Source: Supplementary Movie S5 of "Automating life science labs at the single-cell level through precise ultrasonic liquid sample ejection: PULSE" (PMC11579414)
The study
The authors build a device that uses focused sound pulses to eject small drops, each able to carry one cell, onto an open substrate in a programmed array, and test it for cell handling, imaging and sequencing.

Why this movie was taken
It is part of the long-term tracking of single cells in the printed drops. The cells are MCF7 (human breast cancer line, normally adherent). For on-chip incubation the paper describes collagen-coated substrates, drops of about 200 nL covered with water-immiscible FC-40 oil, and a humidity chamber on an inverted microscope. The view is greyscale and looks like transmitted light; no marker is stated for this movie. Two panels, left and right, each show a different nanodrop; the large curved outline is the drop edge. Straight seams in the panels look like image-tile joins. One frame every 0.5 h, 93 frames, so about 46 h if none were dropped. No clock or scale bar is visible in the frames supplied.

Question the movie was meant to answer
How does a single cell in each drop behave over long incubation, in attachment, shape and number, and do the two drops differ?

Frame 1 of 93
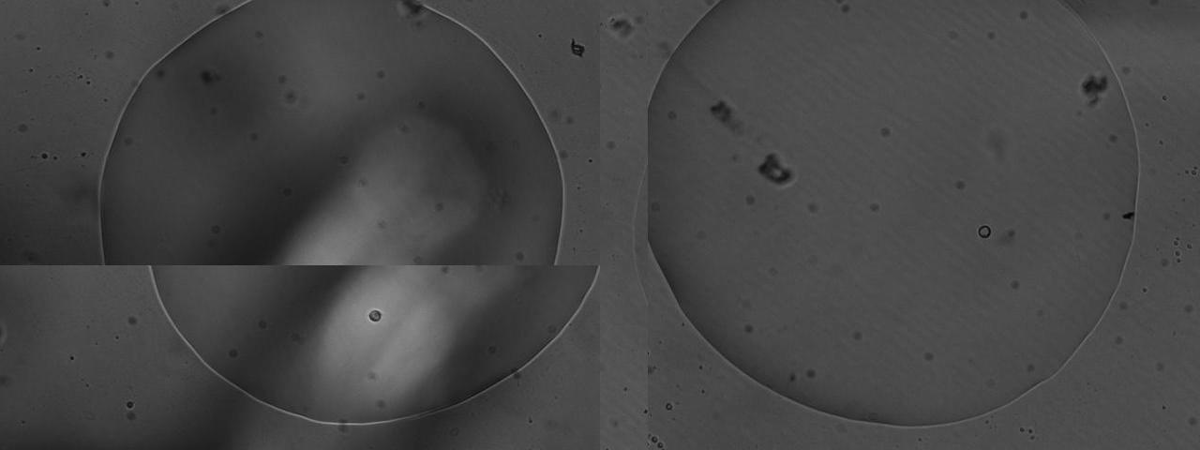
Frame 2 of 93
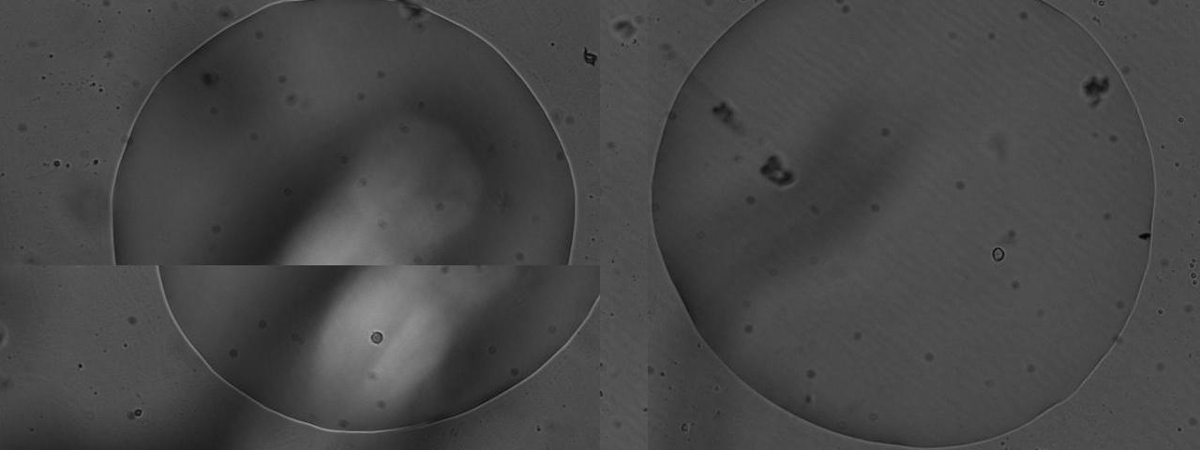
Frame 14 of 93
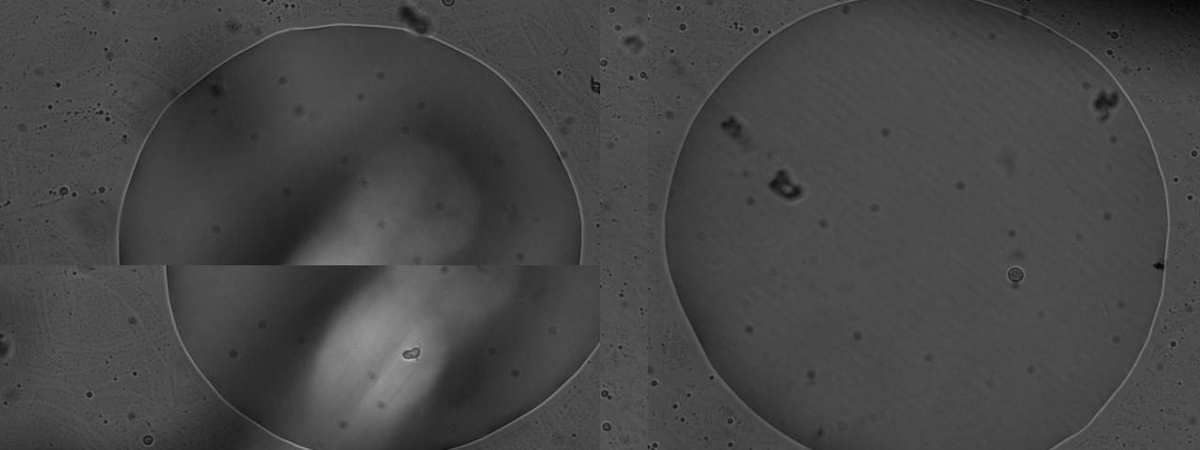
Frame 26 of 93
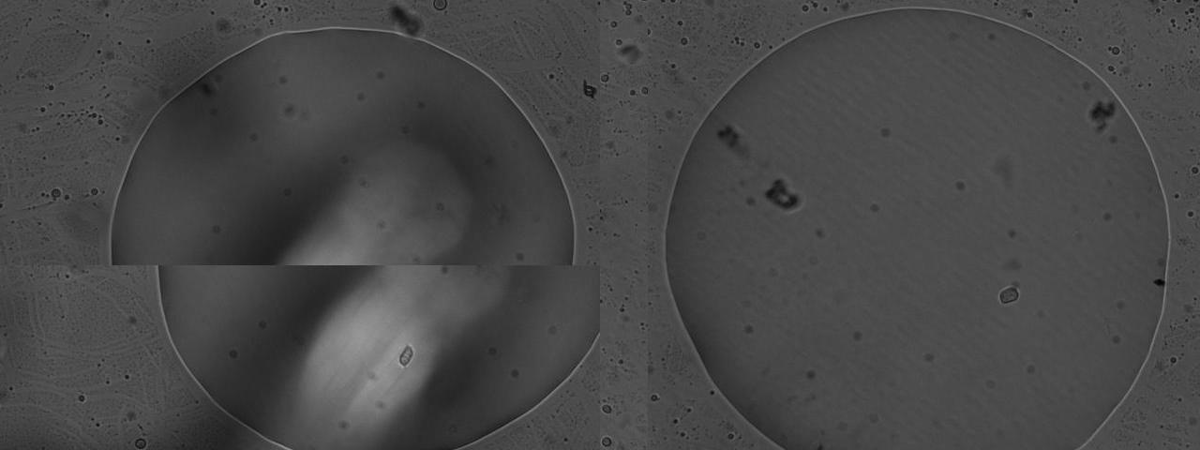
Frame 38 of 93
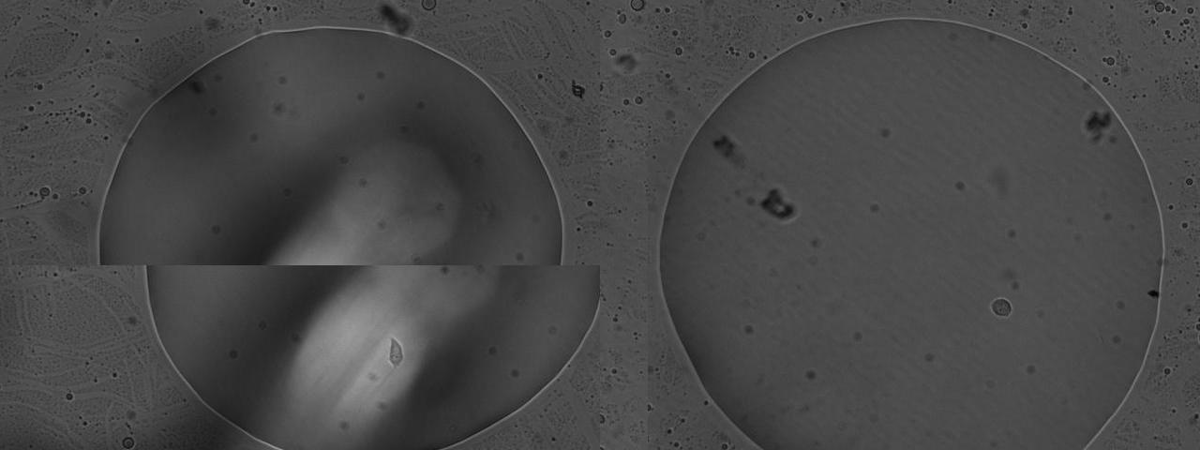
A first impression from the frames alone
Division coincides with the switch from drifting to staying put in both drops. Both mothers drift within their drops without a protrusion. After division (left about frames 11-12, right about frames 14-15) both pairs stay within a fraction of a cell diameter. The left daughters make the first tapered ends within about an hour of dividing. Mitotic exit normally reactivates integrins and restarts cell spreading, so division itself may have triggered the first lasting contact, rather than contact being needed before division. The alternatives are that adhesion simply matured at about 6 h in both drops, or that early flow in the drops died down. With two drops the coincidence is only suggestive.

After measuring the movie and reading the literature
Cells quieten before they divide, not after
In 2 of 2 drops the lone cancer cell had already become quiet before it divided (clearly in one drop, about 2.5 hours before; only briefly in the other, about 1 hour before), so division is unlikely to be what stopped the drifting.

What cannot be tested comes first: there are no beads in the drops, no non-dividing cells with usable positions, and no adhesion marker. The cause of the stop is therefore inferred, from two cells in one movie.

The first reader saw each MCF7 cell drift, divide, then stay put, and proposed that division triggered the first lasting contact. Drift and divisions are real. The coincidence is not supported.

The view shifts during the first hours, so I measured each cell against its own drop edge. The edge arc and a speck on it shift together in the right panel, and the pattern outside the left drop moves with its edge. Camera dust and out-of-plane debris were excluded.

Left divides at frame 12, right at frame 15. The right mother moves 0.8-6.2 px per half hour to frame 9, then 0.5-1.8 px over frames 10-14. The left moves 2-16 px to frame 9, then 0.3-1.3 px to frame 12. Across three edge references per drop, the best changepoint through frame 26 is frame 10 in five of six cases and 11 in one; none falls at division. Quiet thus precedes division in 2 of 2 cells, by about 2.5 h on the right and 1 h on the left. Movement then rises with or just after division in both, and the right pair is displaced by half a cell.

Several results weaken this. The left quiet interval is brief and not significant alone (p = 0.105; right p = 0.008), and that cell had paused and jumped before. With another centroid method the right drop's lowest-error changepoint is frame 21-22. One left reference gives frame 7 when only mother frames are used. So the firm case is 1 of 2.

A shared clock time with different division times favours something that depends on time in the drop: settling and early adhesion, or fading disturbance. Edge jumps also fade and correlate moderately with cell steps. Both mothers look larger and paler around frames 9-11, which may be flattening or focus. Published work does not favour mitosis as an adhesive step: mitotic cells fail to strengthen matrix bonds, and adhesion complexes shrink in G2.

Tapered ends after division appear in 1 of 2 pairs, as ordinary post-mitotic spreading would. The source's Fig. 5f labels what appears to be the right-hand cell half-adherent at 9 h, after the pair at 8 h, and places about half of half-adherence times in the first bin. It does not measure drift. Nothing new is left beyond this timing measurement.

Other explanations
1. Division triggers the first lasting contact (first reader). For: tapered ends appear only in daughters, in 1 of 2 pairs; full quiet in the right drop comes only by about frame 21-22; the left pre-division quiet is short. Against: quiet precedes division in 2 of 2; displacement rises at or just after division in 2 of 2; the right pair stays compact. About 8%.
2. Mitotic entry (G2/M) stills the cell. For: quiet begins 1-2.5 h before division. Against: adhesion complexes are lost in G2 (PMC6122981) and mitotic cells do not strengthen matrix bonds (PMC10104879); the right mother is slightly irregular at frames 9-11 and rounds only at 12-14, after coming to rest. About 7%.
3. Stage or chamber motion misread as drift. For: much of the raw right-cell motion is edge motion, and residual steps correlate with edge jumps. Against: steps of 2-6 px (right) and 2-16 px (left) remain after subtraction with three edge references. About 10% as the full explanation; physical disturbance during shifts probably contributes.

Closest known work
PMC11579414 (opened, source): same cells and adherence classes; does not measure displacement against division.
PMC10104879 (passages opened; nearest known result): mitotic cells initiate matrix adhesion but cannot strengthen it or spread. Same theme; differs in cells (HeLa, MDCK) and force measurements.
PMC6122981 (passages opened): adhesion-complex area grows G1 to S, falls in G2 and is lost hours before mitosis; differs in already adherent cells.
PMC7614879 (not opened, abstract only): respreading at mitotic exit.
What is left as new: nothing beyond a two-cell timing measurement. No report of division triggering a suspended cell's first attachment was found in 6 title-and-abstract searches, which does not show that none exists.

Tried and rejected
First segmentation was captured by sensor dust and shading; discarded. The second tracker is good by eye for frames 1-30 in both panels; left positions fail at many later frames (31-43 and beyond) and were not used. Right-panel debris rejected as a reference. Small-window edge tracking failed at frames 1-3 and was redone; the right 'left-arc' reference still differs at frame 1. Movie S6 as a non-dividing control: tiles are re-centred.

